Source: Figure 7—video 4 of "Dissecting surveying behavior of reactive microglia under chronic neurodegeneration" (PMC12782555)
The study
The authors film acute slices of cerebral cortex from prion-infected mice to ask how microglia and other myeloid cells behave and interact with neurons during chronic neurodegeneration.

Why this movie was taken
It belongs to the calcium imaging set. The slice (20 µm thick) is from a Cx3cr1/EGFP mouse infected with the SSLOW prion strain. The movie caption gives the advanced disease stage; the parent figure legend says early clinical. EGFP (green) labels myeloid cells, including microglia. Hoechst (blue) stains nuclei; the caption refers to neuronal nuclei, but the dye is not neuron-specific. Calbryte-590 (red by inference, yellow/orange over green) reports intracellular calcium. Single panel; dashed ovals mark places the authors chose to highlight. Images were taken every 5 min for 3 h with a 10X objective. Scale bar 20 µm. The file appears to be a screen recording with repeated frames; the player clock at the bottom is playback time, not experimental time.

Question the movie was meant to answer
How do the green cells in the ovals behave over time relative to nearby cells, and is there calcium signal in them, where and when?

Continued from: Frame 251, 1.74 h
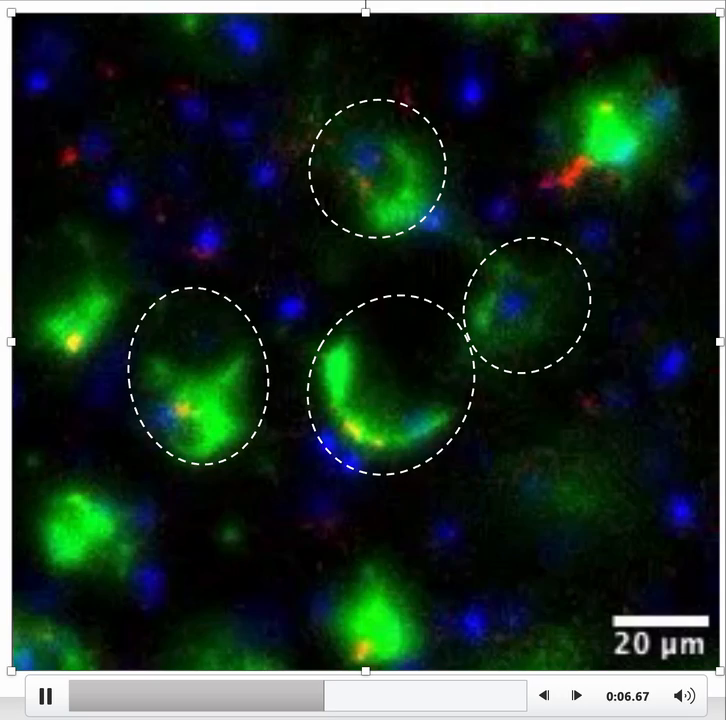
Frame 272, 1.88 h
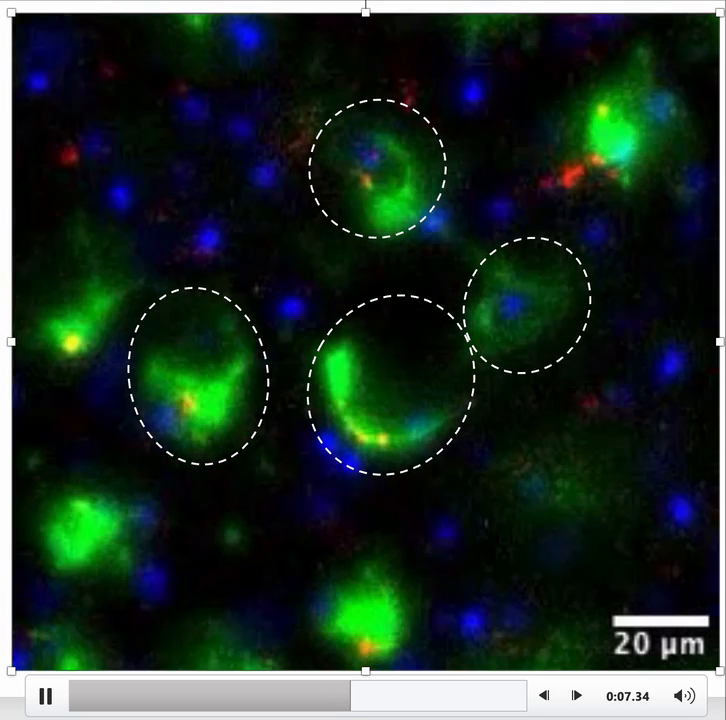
The left-oval myeloid cell now commits to its fork: over two 5 min steps the body empties upward into the arms, probably by rear contraction, and its bulk shifts about 4 µm. For one step its inner arm is continued by a thin strand to a small EGFP-positive swelling about 10 µm beyond, which is gone by the next, so it also made a brief probe away from its target. The arms thicken into a cup facing the fainter nucleus, while EGFP retreats from beneath the dim one, so the cell appears to be switching neighbours. Its Calbryte spot moves only about 2 µm and becomes rear-sided, again fitting lagging organelles, though local calcium is not excluded.

In the upper oval, EGFP at the nucleus's side resolves into a thin curved arm, separated from the nucleus by a dark gap. It may be enclosing a cell body around that nucleus, and the Calbryte signal inside the curve keeps rising as the arm forms. In the right oval, the faint wrap becomes a fuller ring.

The lower cell first spreads irregularly, then rounds up, leaving the stationary Calbryte spot at its edge. The central arc holds while its two puncta draw together to about 4 µm, continuing the reversible clustering.

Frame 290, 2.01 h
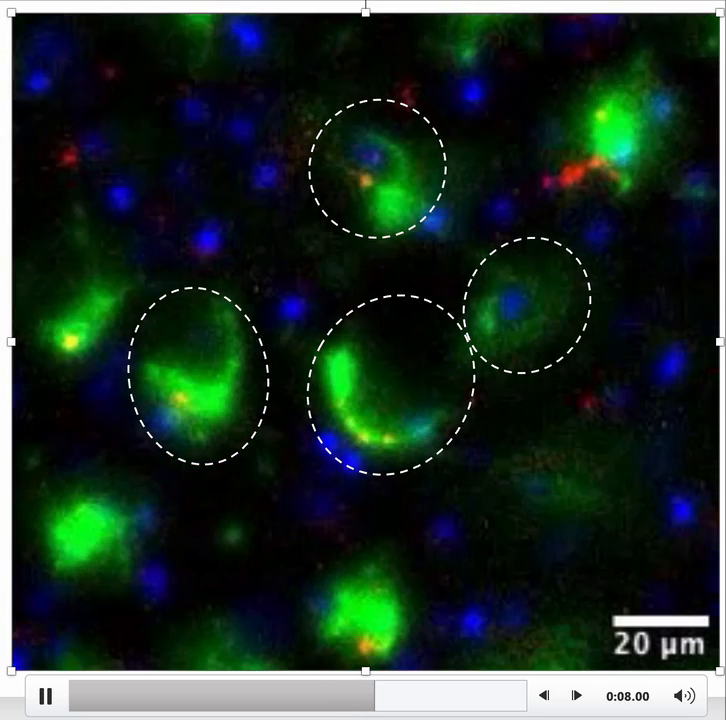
The left-oval myeloid cell turns its fork into a deep cup around the fainter nucleus. Over the first 5 min its inner arm lengthens; by the next step this arm curves roughly 10 µm farther along the nucleus's side while the body flattens into the cup's floor. This looks like actin-driven extension along a neighbour's surface, supporting the switch of targets, although a dark gap and the 10X objective leave direct contact unproven. Its Calbryte spot shifts only about 2 µm, without a broader rise as the arm extends.

In the upper oval, EGFP first thickens along the curved arm; the arm then lies closer over the dim nucleus as the mass below compacts, so this engagement is tightening. Its Calbryte punctum, lodged between mass and nucleus, is the brightest yet, about two and a half times its level when the arm first spread up the nucleus's side. Calcium at the contact could do this, as could organelles gathering there. The right-oval ring becomes more diffuse, possibly through focus.

The central arc persists, its far tip slightly shorter. Its Calbryte puncta spread into a beaded row, reversing their recent clustering and again favouring mobile organelles, though separate calcium sites remain possible.

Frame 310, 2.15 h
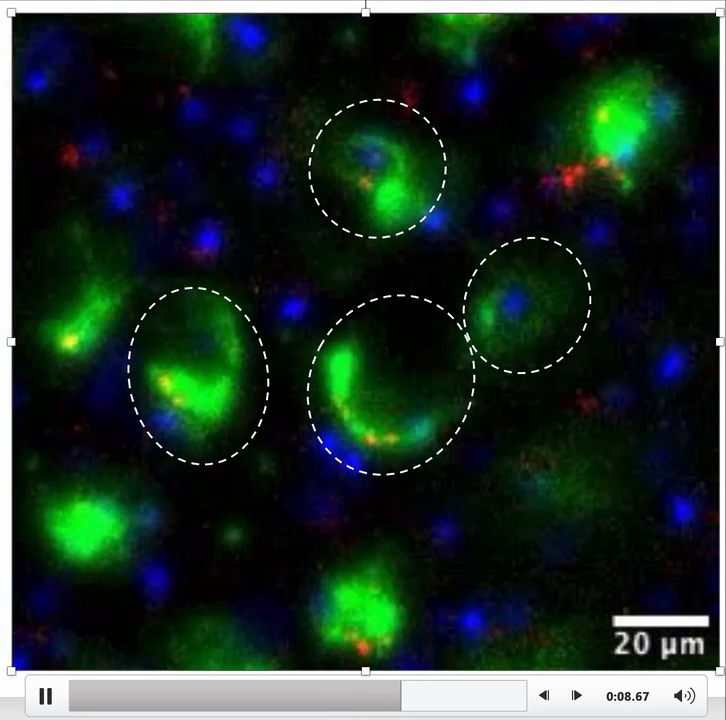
The myeloid cell in the upper oval is wrapping further around its neighbour, while the left-oval cell holds its cup. In the upper oval the curved arm strengthens over the first 5 min; by the next step faint EGFP passes over the top of the dim nucleus to its far side, probably by actin-driven extension. The Calbryte puncta inside the curve lose about half their brightness rather than rise as the wrap advances.

In the left oval the inner arm persists while the outer arm slims. The Calbryte spot moves toward that arm, then resolves into two: one about 5 µm along, the other near the original site. This fits organelles splitting and travelling within an anchored cell, although a second calcium site could also have appeared.

The central arc still curves around the dark space but thins at its bend, so its puncta stand out more without necessarily holding more calcium. At lower left a short spike, faint before, sharpens toward a nucleus in the first step and has retracted by the next, a brief probe unlike these wraps.

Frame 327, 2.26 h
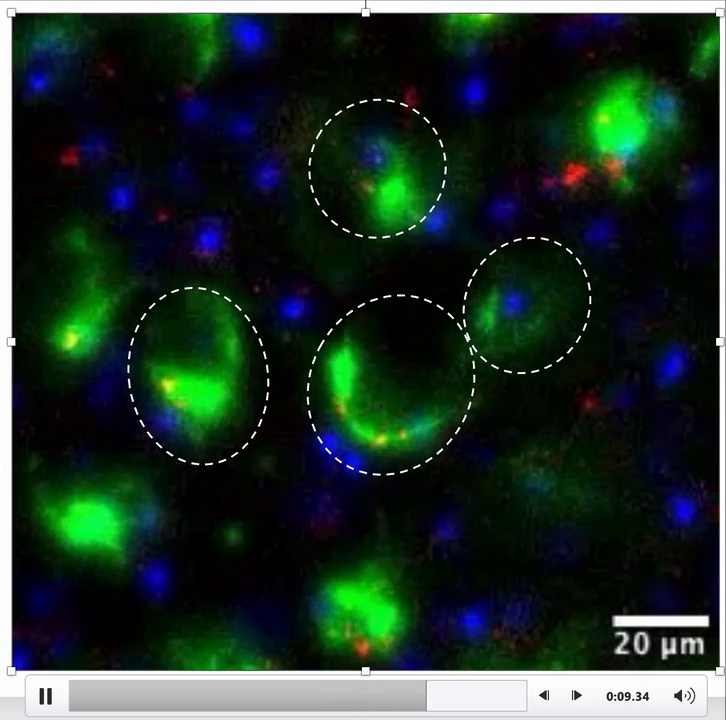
The upper-oval myeloid cell eases off its wrap. For one 5 min step its arm still caps the dim nucleus; by the next, only a short stub touches it and EGFP is gathered in the mass below, although a tilt out of focus is possible. The nucleus remains, so this looks like inspection rather than engulfment. Its Calbryte punctum brightens again while the arm caps the nucleus, then drops about fivefold in the same step as the arm withdraws, so signal and contact change together here; a shared loss of focus could link them.

The left-oval cup is also relaxing: its outer arm shortens as EGFP gathers in the floor, while the fainter inner arm persists. Beyond it, the leftmost cell extends a process to a faint swelling about 20 µm from its Calbryte spot, which stays at the opposite end. The lower-left cell sends out a new spike that lasts both steps.

The central arc holds, its leading puncta sliding about 2 µm toward the tip, while another spot brightens at the base of its thick end. Puncta spreading both ways again suggest organelle transport.

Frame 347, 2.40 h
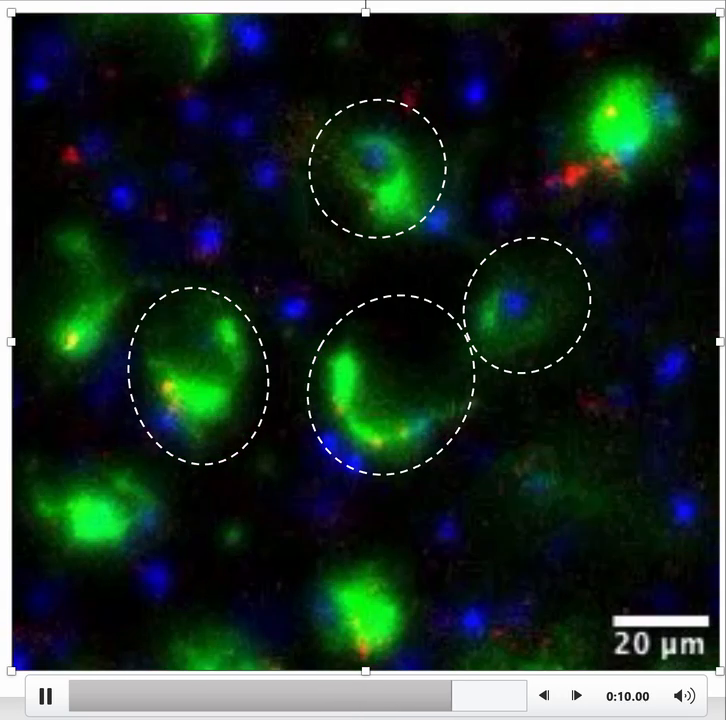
The upper-oval myeloid cell goes back to its neighbour, so the withdrawal was a pause, or a brief loss of focus, in repeated inspection. Faint EGFP returns beside the dim nucleus within one 5 min step, and by the next a hook covers its top, probably by renewed actin-driven extension from the mass below. This time the Calbryte signal beside the nucleus stays near background, so wrapping does not require the punctum that accompanied the earlier wrap.

The lower-left cell swaps probes: its spike retracts while a new arm loops toward the dim nucleus at its side, strengthening over both steps. In the left oval, EGFP gathers into a swelling on the inner arm, about 15 µm from the slimming floor. Similar swellings preceded this cell's earlier translocation, but here the body has not moved. Its Calbryte spots remain on the opposite side, with one now nearer the dim nucleus.

The lower cell fills its notch and compacts. The central arc persists, slightly shorter at its tip, with puncta nearly stationary but dimmer.

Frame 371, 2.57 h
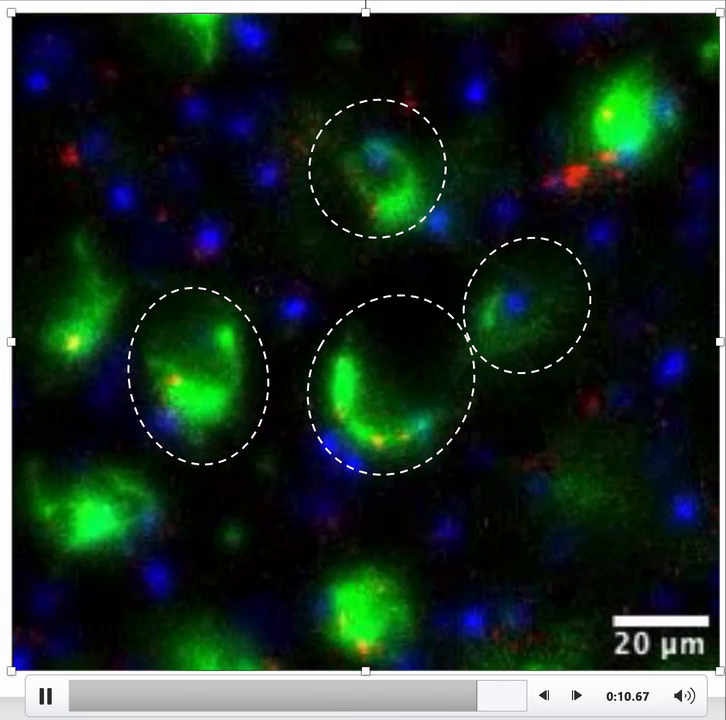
The reactive myeloid cells probe and reset over about 10 min, with no new body translocation. The lower cell first rounds into a ring around a dark pocket, then fills it within the next 5 min step. This is probably a transient membrane cup or large vacuole, or cytoplasm briefly thinning over a nucleus; the rapid refilling gives no evidence of lasting cargo. The bright Calbryte spot at its edge is the stationary one that preceded the cell; weaker signal inside the cell shifts as the ring forms and fills.

The left-oval cell pushes a blunt lobe from its floor past the dim nucleus, away from its cup, then withdraws it. The inner-arm swelling persists but shrinks, so it has not led to the body transfer its earlier counterparts preceded. Its Calbryte signal shifts only about 2 µm toward the cup side, and its total brightness falls by about half.

The upper-oval hook persists over its nucleus as the mass below slims, supporting renewed inspection. The leftmost cell loses its distal swelling and broadens at its base, suggesting cytoplasm returning to the body. The central arc's tip briefly lengthens, but the arc and its puncta hold, still without a whole-cell calcium rise.

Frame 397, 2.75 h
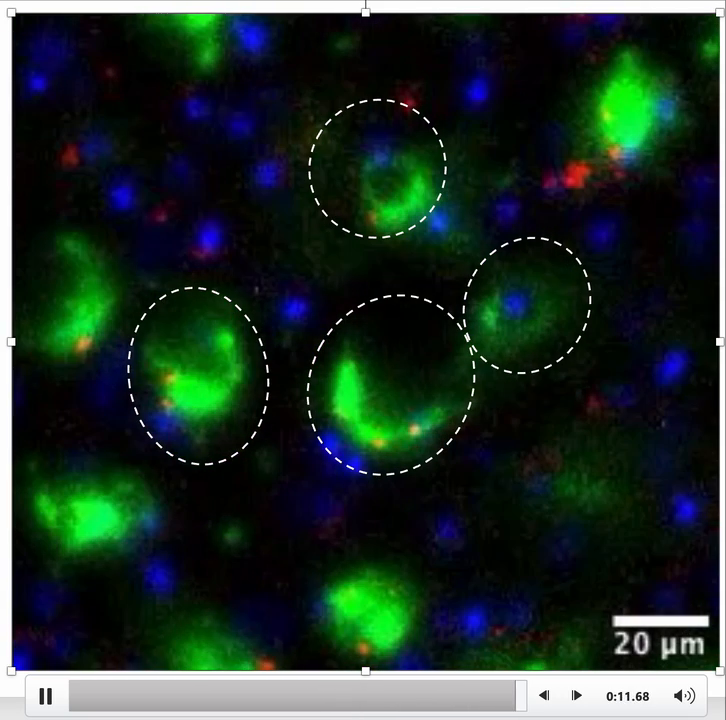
The upper-oval myeloid cell closes a ring on its neighbour, then opens it. Over the first two 5 min steps EGFP encloses a dark space with the dim nucleus lying at its upper edge, as an eccentric nucleus in an unlabelled cell body would. By the third step EGFP has left the nucleus but still cups the dark space below it. So the cell gives up the cap over the nucleus while keeping part of its hold, which fits repeated inspection rather than engulfment. The ring forms and opens without a clear Calbryte rise.

The central cell renews its longer hold, probably by actin-driven extension: its arc reaches about 4 µm further past the rim nucleus. Its leading Calbryte punctum slides about 3 µm the same way, leaving two spots some 8 µm apart, again favouring organelle transport.

The left-oval cup persists as its Calbryte signal separates into two spots. The leftmost cell bends into a crescent, its spot becoming more distinct where EGFP thins. The lower cell loses its roundness and notches in the last step, exposing the stationary Calbryte spot at its edge. No whole-cell calcium rise was captured.

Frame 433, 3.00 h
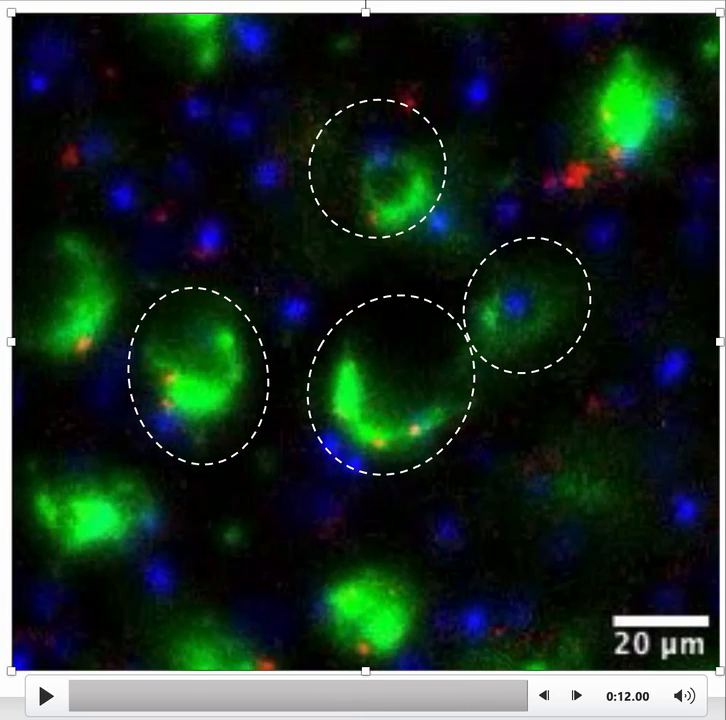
No new cell behaviour can be read here: playback has reached its end and the recording holds its last image. The unchanged cup in the left oval, the open cup below the dim nucleus in the upper oval and the central cell's arc are therefore not evidence that these contacts stabilised, and the fixed Calbryte spots are not evidence of sustained calcium.

The series ends with these reactive myeloid cells still engaged. Over the sequence, some moved their bodies, others repeatedly partly wrapped and released neighbours, and the central cell kept its arc once it had formed. No engulfment was completed in view, and whether the neighbours are neurons remains unproven. Calbryte stayed punctate. Some puncta lagged behind or slid within the cells and changed severalfold in brightness: in the left cell as it rounded up, in the upper cell during its first wrap. Others, including the spot under the lower cell and the patch at upper right, never moved whatever the cells did and were probably outside them. Dye-loaded or autofluorescent organelles could explain most of this. Local calcium remains possible, and 5 min sampling would miss brief transients.

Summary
Reactive myeloid cells, probably mostly microglia, share this prion-infected cortex with nuclei that may be neuronal. They survey by extending a process, sometimes moving the body into it, then retracting the rear, probably through actin protrusion and actomyosin contraction. Times are labels; the file holds 36 images taken 5 min apart, so 0.42 h is about 5 min of slice time, 0.97 h about 45 min and 2.75 h about 175 min.

The left-oval cell built a stalk and distal swelling (0.84 h), moved its bulk about 23 µm (0.97 h) and absorbed its tail by 1.26 h. It then probed, forked (1.64–1.88 h) and cupped a fainter nucleus from 2.01 h to the end. The lower cell also translocated, about 18 µm by 0.97 h, then repeatedly spread and rounded. The central cell curved around a dark space by 0.69 h and kept this arc to the end. The upper-oval cell wrapped, withdrew and rewrapped its neighbour (1.74–2.75 h), finally leaving the nucleus but still cupping a dark space below it. Calbryte stayed punctate, with no whole-cell rise captured and no engulfment completed in view.

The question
The movie answers the behaviour part clearly for the left, central and upper ovals: cells there respectively relocate and cup a neighbour (0.84–2.15 h), hold a long-lasting arc (0.69–3.00 h), and repeatedly wrap and ease off (1.74–2.75 h). The right-oval ring is too dim and focus-sensitive to be sure. Direct contact and neuronal identity are unproven. In fixed prion-infected cortex, partial envelopment of neurons is common and complete encircling rare [PMC11601909], which fits.

The calcium part is answered only partly. In the left cell the puncta brighten about sixfold between 0.84 and 1.26 h, as it relocates and rounds up, then decline while it cups. In the central arc they are strongest around 1.3–1.6 h and roughly halve by the end. In the upper cell they peak during the first wrap (1.88–2.2 h), collapse as the arm withdraws (2.26 h) and stay weak during the second wrap. The right oval has almost none. So wrapping occurs with and without strong Calbryte. The same laboratory interprets sustained Calbryte signals in mobile microglia as prolonged calcium bursts [PMC13365027]. Here calcium, trapped dye, autofluorescence and focus cannot be separated, and 5 min sampling misses brief transients.

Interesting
1. The central arc outlasts its neighbours' contacts while its puncta cluster and disperse. The dark space could be an unlabelled neuronal soma or a vessel, so this may be neuronal envelopment or perivascular residence. The persistence is clear; the partner is unknown. Neuronal and endothelial labels with confocal stacks would decide.

2. The upper-oval cell returns to the same nucleus after withdrawing, and the nucleus remains. Calbryte rises and falls with the first wrap but not the second. This could be repeated inspection or failed engulfment; I am moderately confident, since tilting out of focus could mimic release. Faster volumetric imaging with a neuronal membrane marker, with and without blocking P2Y12 or phagocytic receptors, would test it.

3. Calbryte puncta of the left and lower cells lag behind the moving bodies, then catch up as tails retract (0.97–1.26 h). A spot beneath the lower cell and a patch at upper right instead stay in place throughout, with or without EGFP over them, so overlap alone does not assign signal to a cell. The moving puncta may be lysosomes, which are enlarged in enveloping microglia [PMC11601909] and can hold lipofuscin-like autofluorescence [PMC10624656]. I favour organelles, moderately, though the severalfold brightening leaves room for calcium. Unloaded controls, a lysosomal dye, calcium chelation and second-scale imaging of a genetically encoded sensor would separate them.

